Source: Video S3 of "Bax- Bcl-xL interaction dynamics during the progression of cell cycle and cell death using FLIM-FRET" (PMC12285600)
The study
The authors build stable U251-MG human glioblastoma lines carrying a FRET pair, ECFP-Bax (pro-apoptotic) and YFP-Bcl-xL (anti-apoptotic), plus FUCCI cell cycle reporters, to follow protein interaction and cell cycle stage in the same live cells.

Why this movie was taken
To check the line expressing all four probes during growth; no drug is mentioned for it. mKO2-hCdt1(30/120) reports G1 to G1/S; miRFP670-hGeminin(1/110) reports S/G2/M. Three panels, apparently: left, ECFP-Bax (cyan) and YFP-Bcl-xL (yellow); middle, the two cell cycle reporters in red and green (probably mKO2-hCdt1 red and miRFP-Geminin green, but the assignment is not stated); right, all channels over transmitted light. Live confocal time-lapse, stated as 48 h; 87 frames, so roughly 33 min apart if evenly spaced. No clock is printed. Scale bar 25 µm.

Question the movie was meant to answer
How do the two cell cycle reporters and the two tagged proteins behave in individual cells over time?

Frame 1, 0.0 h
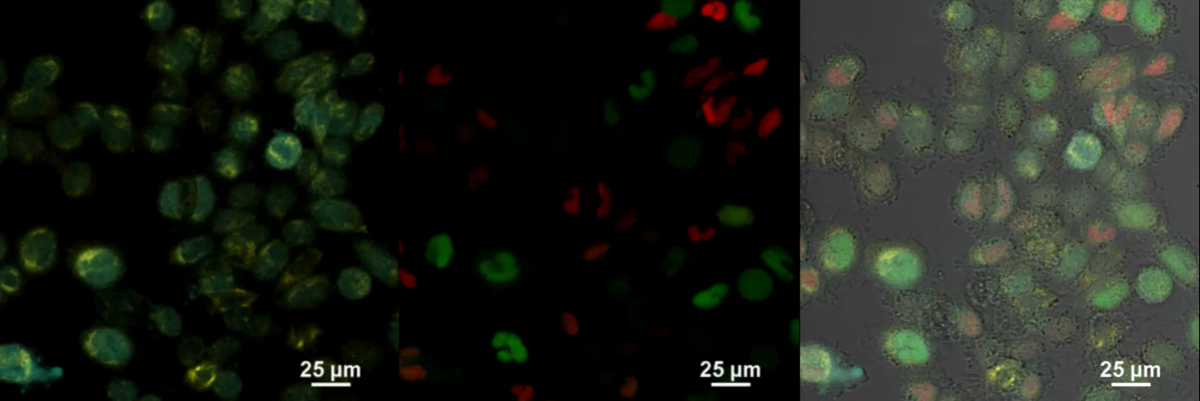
These are U251 glioblastoma cells carrying two reporter pairs. Bax is mostly cytosolic in healthy cells; when activated it inserts into the outer mitochondrial membrane and permeabilises it. Bcl-xL, anchored largely on mitochondria, binds Bax and returns it to the cytosol. Cell cycle stage is read from timed destruction: SCF-Skp2 removes the Cdt1 fragment from S phase onward, while APC/C-Cdh1 removes geminin from late mitosis through G1 [PMC10958192]. The movie asks whether both systems run normally together in undrugged cells; intensity alone does not measure Bax-Bcl-xL binding, which needs FRET lifetime.

The population is asynchronous: most labelled nuclei carry one cycle reporter, and one toward the right edge carries both, as expected at G1/S. Many nuclei are already horseshoe-shaped or lobed at this first frame, so abnormal nuclear shape is present before any long light exposure. Two Cdt1-positive nuclei (taking the likely channel assignment) face each other in closely apposed cells, probably sisters in G1 after a recent division. Bcl-xL concentrates in caps and patches beside nuclei, probably crowded mitochondria, whereas Bax is more diffuse and overlaps the nuclei. Expression varies widely between cells. One Bax-bright round cell is filled evenly by weak geminin, which fits mitosis after nuclear envelope breakdown.

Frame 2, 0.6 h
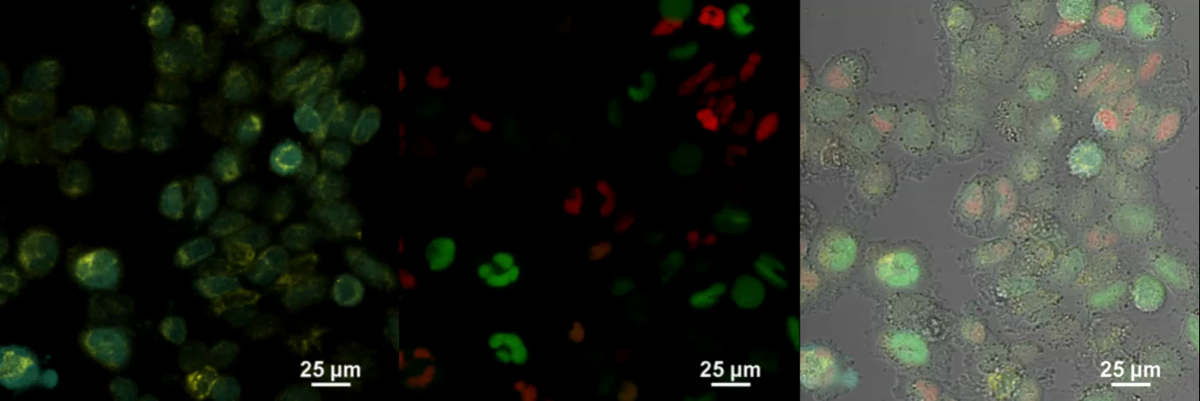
One cell near the right edge appears to be crossing from G1/S into S phase. Its nucleus carried both reporters, but the Cdt1 signal has now almost gone while geminin remains, which is what SCF-Skp2 destruction of the Cdt1 fragment would produce once replication begins. Losing it within one interval is plausible because the control is proteolysis. A focus shift is less likely, since it should dim both reporters. The lobed Cdt1 nucleus nearby also fades, but it gains no geminin, so that change may be focal.

The paired cells stay closely apposed and Cdt1-positive, fitting sisters in G1. The Bax-bright cell remains round, with weak geminin still spread through it and Bcl-xL patches around a clear centre, as expected when mitochondria are kept out of a spindle; no Bax shift onto mitochondria is evident. At lower right, geminin fills most of a second round cell; this could be mitosis after nuclear envelope breakdown or simply a large G2 nucleus, and division would decide.

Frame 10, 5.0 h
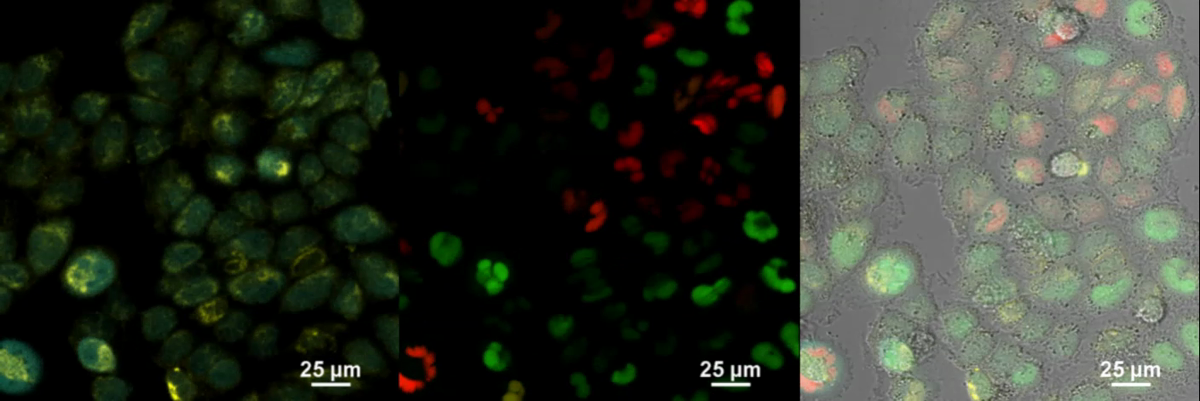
At least three nuclei pass from G1 through G1/S into S phase. Two central ones carry both reporters around 1.1-1.7 h and keep only geminin by 3.3 h. A horseshoe-shaped nucleus farther right holds Cdt1 longer, turns mixed around 3.9 h and is almost purely geminin by 5.0 h. In each, geminin rises before Cdt1 is gone, which fits APC/C-Cdh1 switching off before SCF-Skp2 clears the Cdt1 fragment, and the handover takes only about 1-2 h. A focus change would not swap one reporter for the other, though it may contribute to weak nuclei brightening elsewhere.

The round cell at lower right stretches into two overlapping lobes at 1.1 h and loses its geminin by 2.2 h; weak Cdt1 appears beside the granular cell left there by 5.0 h, so mitotic exit is likelier than death. The Bax-bright cell also leaves mitosis: it contracts raggedly at 1.1 h, loses its diffuse geminin by 1.7 h as its outline pinches, and gains faint Cdt1 by 4.5 h. Separate daughters are not resolved. Two older neighbours gain Cdt1 over the same hours. A geminin-positive cell at lower left shrinks, keeping its geminin. Mitochondrial Bax cannot be resolved in either shrunken cell.

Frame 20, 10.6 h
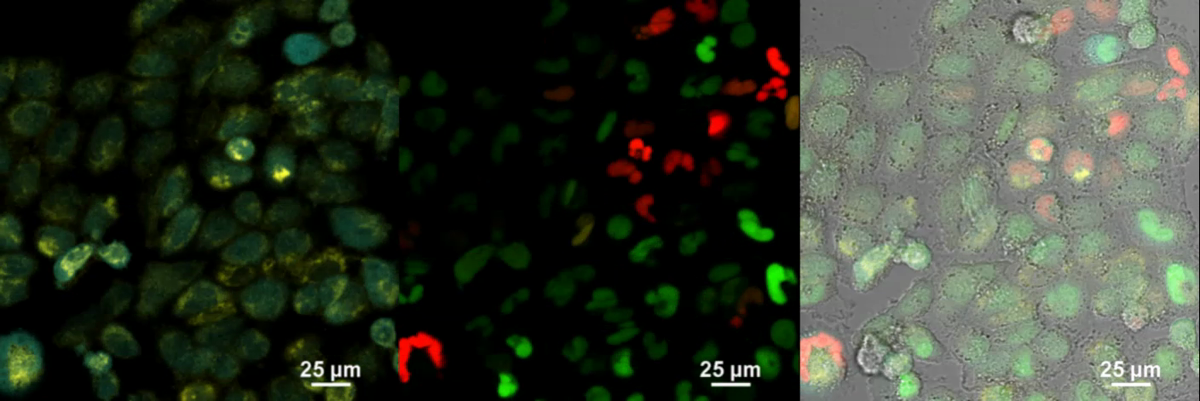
Several geminin-positive cells enter mitosis. Geminin leaves its nuclear outline and fills the rounded cells, as expected when the nuclear envelope breaks down. By 7.8 h this has happened in three lower-left cells and one at lower right. The uppermost left cell and the lower-right cell each give way to two small cells by 8.9 h, with geminin largely lost or dimmer, consistent with APC/C-driven destruction; the lower-right pair presses together again by 9.5 h. A top-right cell appears to divide by 10.6 h. The middle left cell, whose nucleus was split into about four lobes until 7.3 h, is slower: it blebs at 8.9 h, rounds again, then is drawn into two linked lobes still holding geminin, probably in cytokinesis with delayed clearance. The third cell's fate is unclear beside a granular, blebbing cell that could be dying.

One central nucleus shifts gradually from Cdt1 to mixed signal, fitting G1/S. The first Bax-bright cell's site resolves into two cells by 6.7 h, each with a dense Bcl-xL cap; both carry Cdt1 by 9.5 h, so it probably divided and entered G1. Bax remains largely diffuse in mitotic cells, without resolvable mitochondrial recruitment.

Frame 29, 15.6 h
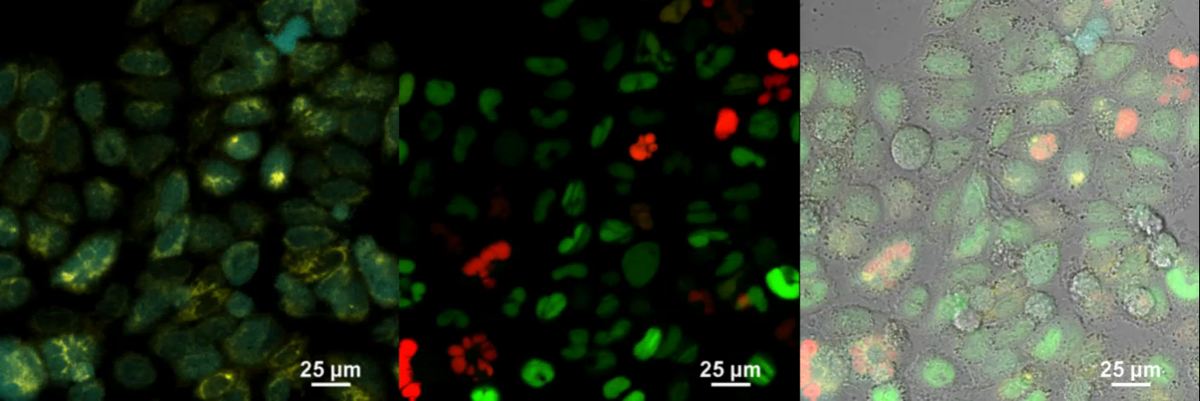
Two mitoses appear to fail while the reporter cycle still runs on. The linked lobes lose geminin by 11.2 h and both nuclei gain Cdt1 by 12.3 h, so APC/C activation and G1 entry did follow, only late. By 15.6 h the nuclei abut within what looks like one spread cell, suggesting the furrow regressed, although tightly apposed sisters are not excluded. At lower left, where I suspected death, a Cdt1-positive ring of many small nuclei appears in a respread cell. It probably exited mitosis with scattered chromosomes, each group acquiring its own envelope.

A cell near the right edge rounds with geminin throughout by 13.4 h, becomes two geminin-poor cells by 14.0 h, then blebs violently. A second Bax-bright cell, near the top edge and distinct from the earlier one, enters mitosis at 11.2 h, forms two bodies at 12.8 h, then turns ragged and loses geminin; its two Bax-bright parts touch again by 15.1 h. Either could be dying, but the lower-left cell shows that blebbing alone is not decisive. At upper left, another cell stays round from 12.8 h with dim, diffuse geminin, suggesting prolonged mitosis.

Most of the field has meanwhile reached S/G2: geminin nuclei now make up about three quarters of the labelled nuclear area, against half at the start. The mixed population is moving partly in step.

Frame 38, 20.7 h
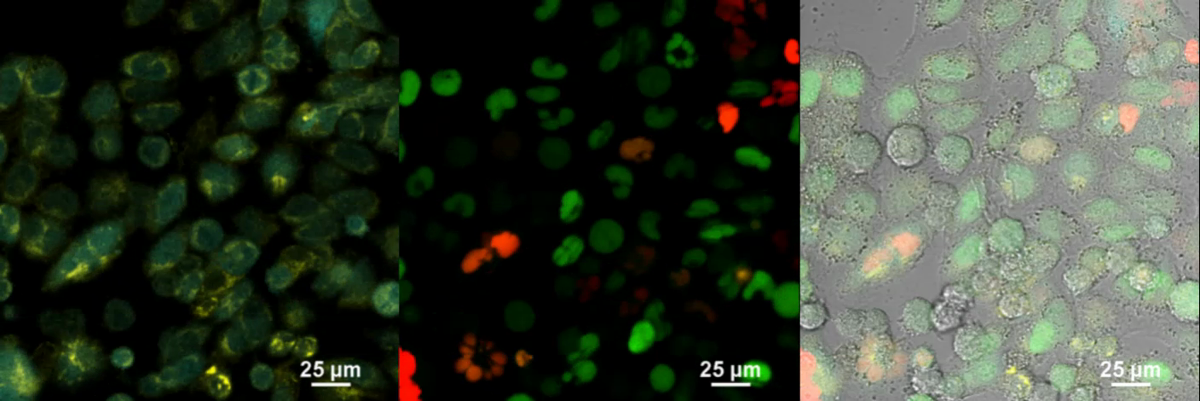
Cells with abnormal nuclei still move toward S phase. The lobed Cdt1 nucleus near the centre, at the site of the first Bax-bright cell, becomes clearly mixed by 19-20.7 h. The lower-left ring of small nuclei shifts the same way, geminin rising from about a tenth to a quarter of its combined signal, its members roughly together, as expected if nuclei sharing one cytoplasm share APC/C and Skp2 control. U251 cells carry mutant p53 [PMC6406555]. In mouse fibroblasts, losing p53 lets binucleate cells enter S phase after failed cytokinesis [PMC554097], so mutant p53 probably weakens the G1 block here.

At the site of the violently blebbing right-edge pair, irregular Cdt1 nuclei appear by 18.4-19.0 h, so G1 entry after disordered mitosis is likelier than death. The Bax-bright cell near the top has respread. Fragmented Cdt1 nuclei emerge mostly beside it, probably in a neighbour, so its own cycle state is unknown.

Mitotic entry continues: the bright geminin nucleus at the right edge gives way by 19.0 h to dimmer signal filling a round cell. The upper-left cell is still round, but its diffuse geminin has halved and faint Cdt1 appears by 20.7 h, suggesting it slipped out of mitosis without dividing. It gains two rounded neighbours, so mitotic delay may be widespread; imaging stress is one possible cause. Small cells with condensed Bcl-xL at the bottom may be dying.

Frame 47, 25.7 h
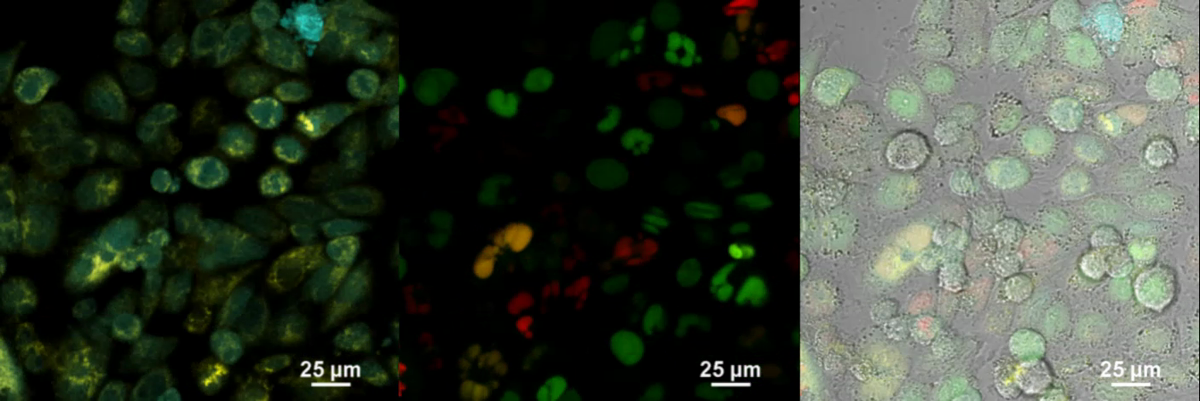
The two failed mitoses now appear to approach another round of replication. In the multinucleate cell left of centre, both main nuclei shift smoothly together from Cdt1 to mixed signal, geminin reaching about 40% of the total by 25.7 h. The lower-left ring of small nuclei also gains geminin relative to Cdt1. This fits APC/C-Cdh1 switching off throughout a shared cytoplasm, and strengthens the furrow-regression reading. The central lobed nucleus finishes the switch, keeping almost only geminin by 25.7 h.

New mitoses are disordered too. Two neighbouring cells right of the multinucleate one fill with geminin by 22.3 h, form three rounded bodies, then a beaded chain by 24.0 h. Their geminin is mostly gone by 25.7 h, suggesting uneven cytokinesis with APC/C still active. Irregular Cdt1 nuclei appearing below fit G1 after similar exits. The upper-left cell has stayed round for over 12 h, yet it has lost nearly all geminin and carried faint Cdt1 by 24.6 h, so rounding alone no longer means mitosis.

The Bax-bright cell near the top abruptly condenses into a granular mass with scattered fragments at 25.7 h, without a clear mitotic geminin signal; the mixed-signal nuclei beside it stay intact. Death is now likelier, but it has recovered from ragged contraction before, and compaction alone could brighten Bax.

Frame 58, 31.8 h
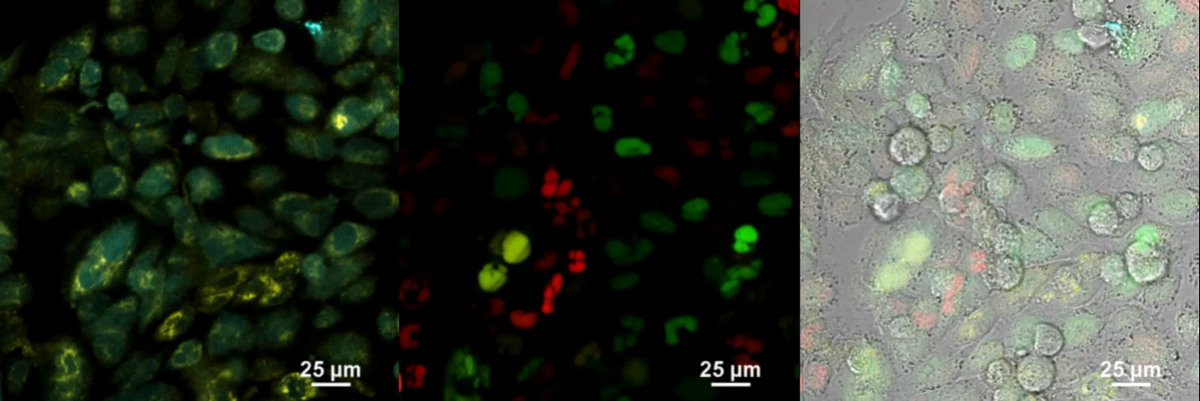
The polyploid-like cells now diverge in pace. The lower-left ring of small nuclei is about four-fifths geminin by 31.8 h, as expected once SCF-Skp2 acts in S phase. The multinucleate cell's main nuclei shift together but still hold Cdt1 as over two-fifths of their signal, whereas small nuclei early in the movie made the handover in 1-2 h. Its G1/S passage is unusually slow, or Cdt1 removal is lagging. To its right, fragmented Cdt1 nuclei brighten steadily from 27.9 h, fitting G1 re-entry after the earlier disordered mitoses.

Mitosis continues in abnormal forms. A lower-right cell filled with geminin at 27.9 h gives way to three small cells joined by thin bridges at 28.5 h, all dimmer in geminin by 30 h. This is probably a division on a three-poled spindle, which extra centrosomes often produce. Just above the long-round upper-left cell, another cell fills with geminin at 28.5 h and is drawn into irregular pieces by 31.8 h. The long-round cell itself stays spherical without geminin.

The Bax-bright cell keeps shrinking to a small remnant without respreading, while the nuclei beside it turn from mixed to geminin, so death is now the best reading for it alone. Bax brightness cannot show that Bax caused it. Elsewhere, Bcl-xL-rich, Bax-poor cells keep reticular Bcl-xL, probably on mitochondria, reflecting uneven expression.

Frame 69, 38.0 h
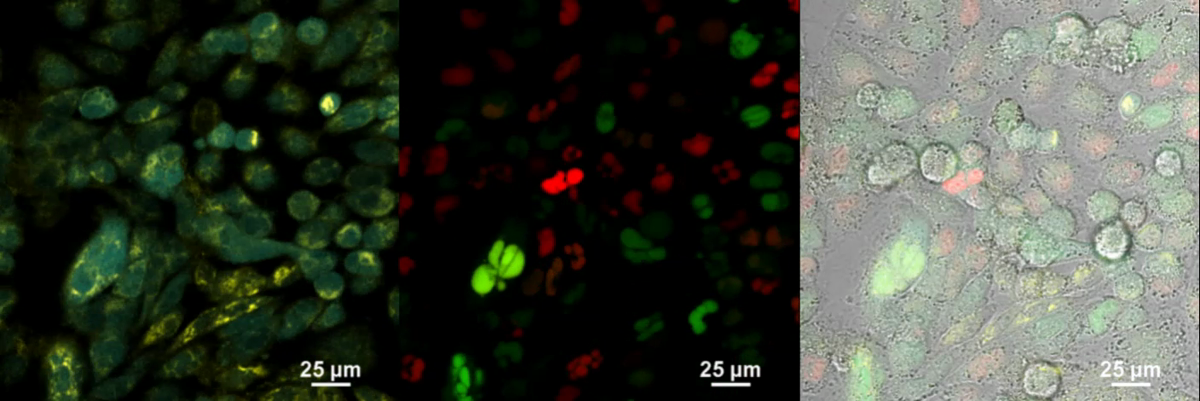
The slow multinucleate cell left of centre drifts further toward S phase. Its nuclei shift in step, geminin rising from about 57% to 68% of the combined signal over six hours, mostly because Cdt1 fades. The direction is what SCF-Skp2 clearance would give with APC/C-Cdh1 off, but the pace is far slower than in small nuclei, so clearance here may be weak or offset by new synthesis. Calling it binucleate was too simple: the two main nuclei are cleft, with smaller lobes or micronuclei between them, probably from unequal chromosome distribution. The lower-left ring keeps geminin without entering mitosis.

Just to its right, irregular Cdt1 nuclei dim and turn mixed by 38.0 h, approaching G1/S, whereas the fragmented group above stays strongly Cdt1-positive. Across the field Cdt1 nuclei now outnumber geminin nuclei, so much of the population has passed through mitosis, orderly or not, into G1.

A central cell divides more cleanly: it rounds by 34.0 h with diffuse geminin and Bcl-xL at its periphery, probably mitochondria excluded from the spindle, then becomes two geminin-poor cells by 35.7 h. One keeps a compact Bcl-xL cap, so crowded mitochondria or stress are possible. The Bax-bright remnant vanishes by 34.0 h, supporting death, though not its cause.

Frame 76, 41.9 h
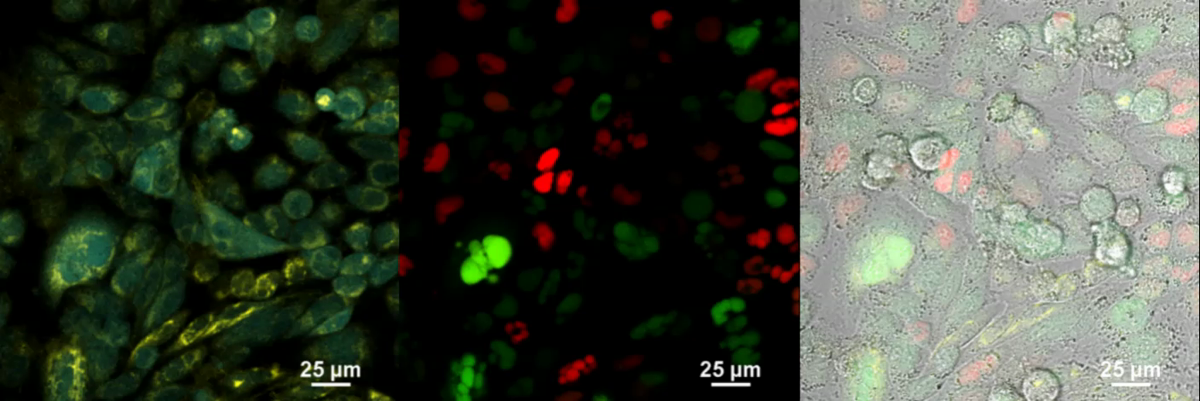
The irregular nuclei just right of the multinucleate cell now pass G1/S. The lower two lose Cdt1 together by about 40 h, keeping weak geminin, and the upper ring-like one follows roughly an hour later. That small lag suggests separate cytoplasms, though it does not prove them. In the multinucleate cell geminin is now about three quarters of the signal, yet some Cdt1 persists, so its clearance is still incomplete. Its main nuclei look rounder and smoother, as if swelling during S or G2, and show no envelope breakdown.

The fragmented group above stays strongly Cdt1-positive. One lobed nucleus bends, then appears as two by 40.7 h; with no geminin or mitotic rounding, this is probably reshaping or rotation in G1, not division.

Near the right edge, a geminin nucleus gives way to diffuse signal in a rounded cell by 40.2 h, fitting mitotic entry, but the cell has not divided by 41.9 h. Where I called the central division cleaner, lobed Cdt1 nuclei appear by 40.2 h beside condensed Bcl-xL, so that exit may also have been disordered. Mitochondrial Bax recruitment remains unresolved.

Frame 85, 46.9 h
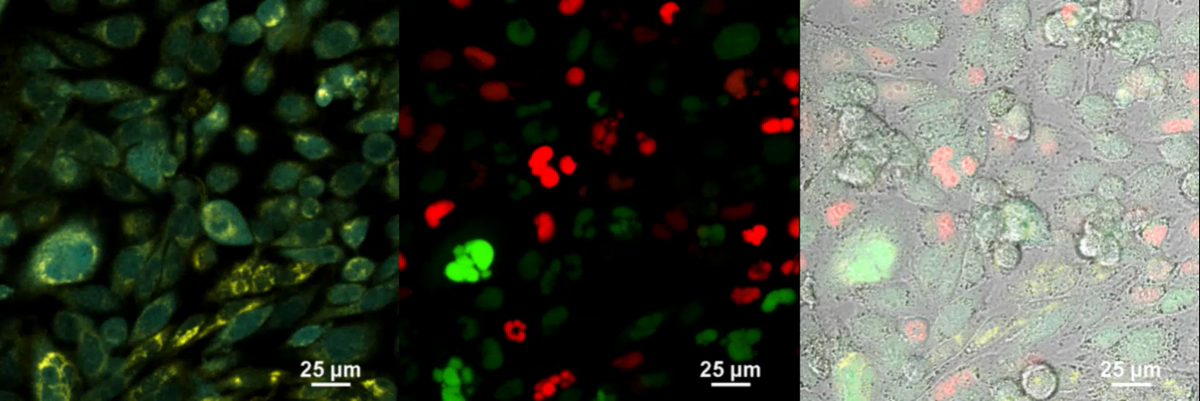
Near the right edge, the delayed mitotic cell ends its arrest without a clean division. Its diffuse geminin fades, and by 43.5 h it has broken into several rounded bodies beside a cell with condensed Bcl-xL. Disordered mitotic exit and death are both possible; faint, scattered Cdt1 patches there by 46.9 h favour G1 entry in at least part of it. Upper-left rounded cells also become a granular, blebbing cluster, but their fate is unclear.

The multinucleate cell shifts and compacts its lobes, yet keeps nuclear geminin with no envelope breakdown. The lower-left cell does likewise. Both thus remain in S/G2, probably because replicating extra DNA, or a G2 checkpoint, delays mitosis.

G1 continues elsewhere: one nucleus above the multinucleate cell steadily gains Cdt1, and the strongly Cdt1-positive fragmented group only rearranges its lobes, without S-phase entry. A large central cell retracts to an oval over several hours while Bcl-xL gathers around its lobed geminin nucleus. The nucleus keeps its outline, so the cell has not entered mitosis, but this could be early rounding before it. Mitochondrial Bax recruitment is still unresolved.

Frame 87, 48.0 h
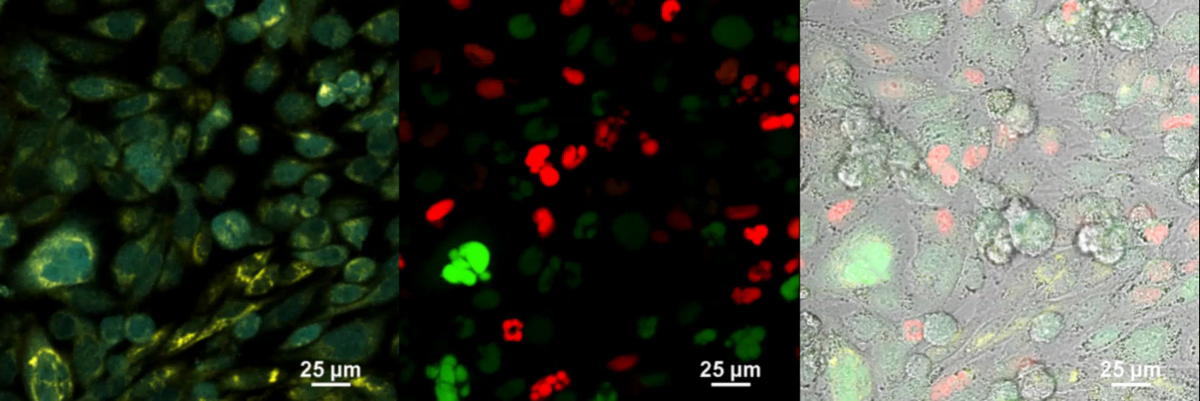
Two more cells enter mitosis. The large central cell completes its slow rounding: by 47.4 h it is spherical and its lobed geminin nucleus has given way to weak, diffuse geminin, as expected when the nuclear envelope breaks down. Its Bcl-xL loses the perinuclear arrangement and mixes through the cell, probably as mitochondria redistribute, while Bax stays diffuse. Lower down, a spindle-shaped geminin-positive cell follows the same course. Neither divides by 48.0 h, so geminin clearance is still to come.

Near the right edge, the scattered Cdt1 patches become distinct small nuclei, strengthening G1 entry with fragmented nuclei after disordered mitosis. The multinucleate and lower-left cells still hold nuclear geminin.

Across 48 h the cycle reporters alternate as expected, even in cells with failed divisions, and the field as a whole moves from an even mix through geminin dominance near 17 h to Cdt1 dominance from about 38 h. Bax-Bcl-xL binding cannot be judged from intensity, and no Bax recruitment to mitochondria was resolved.

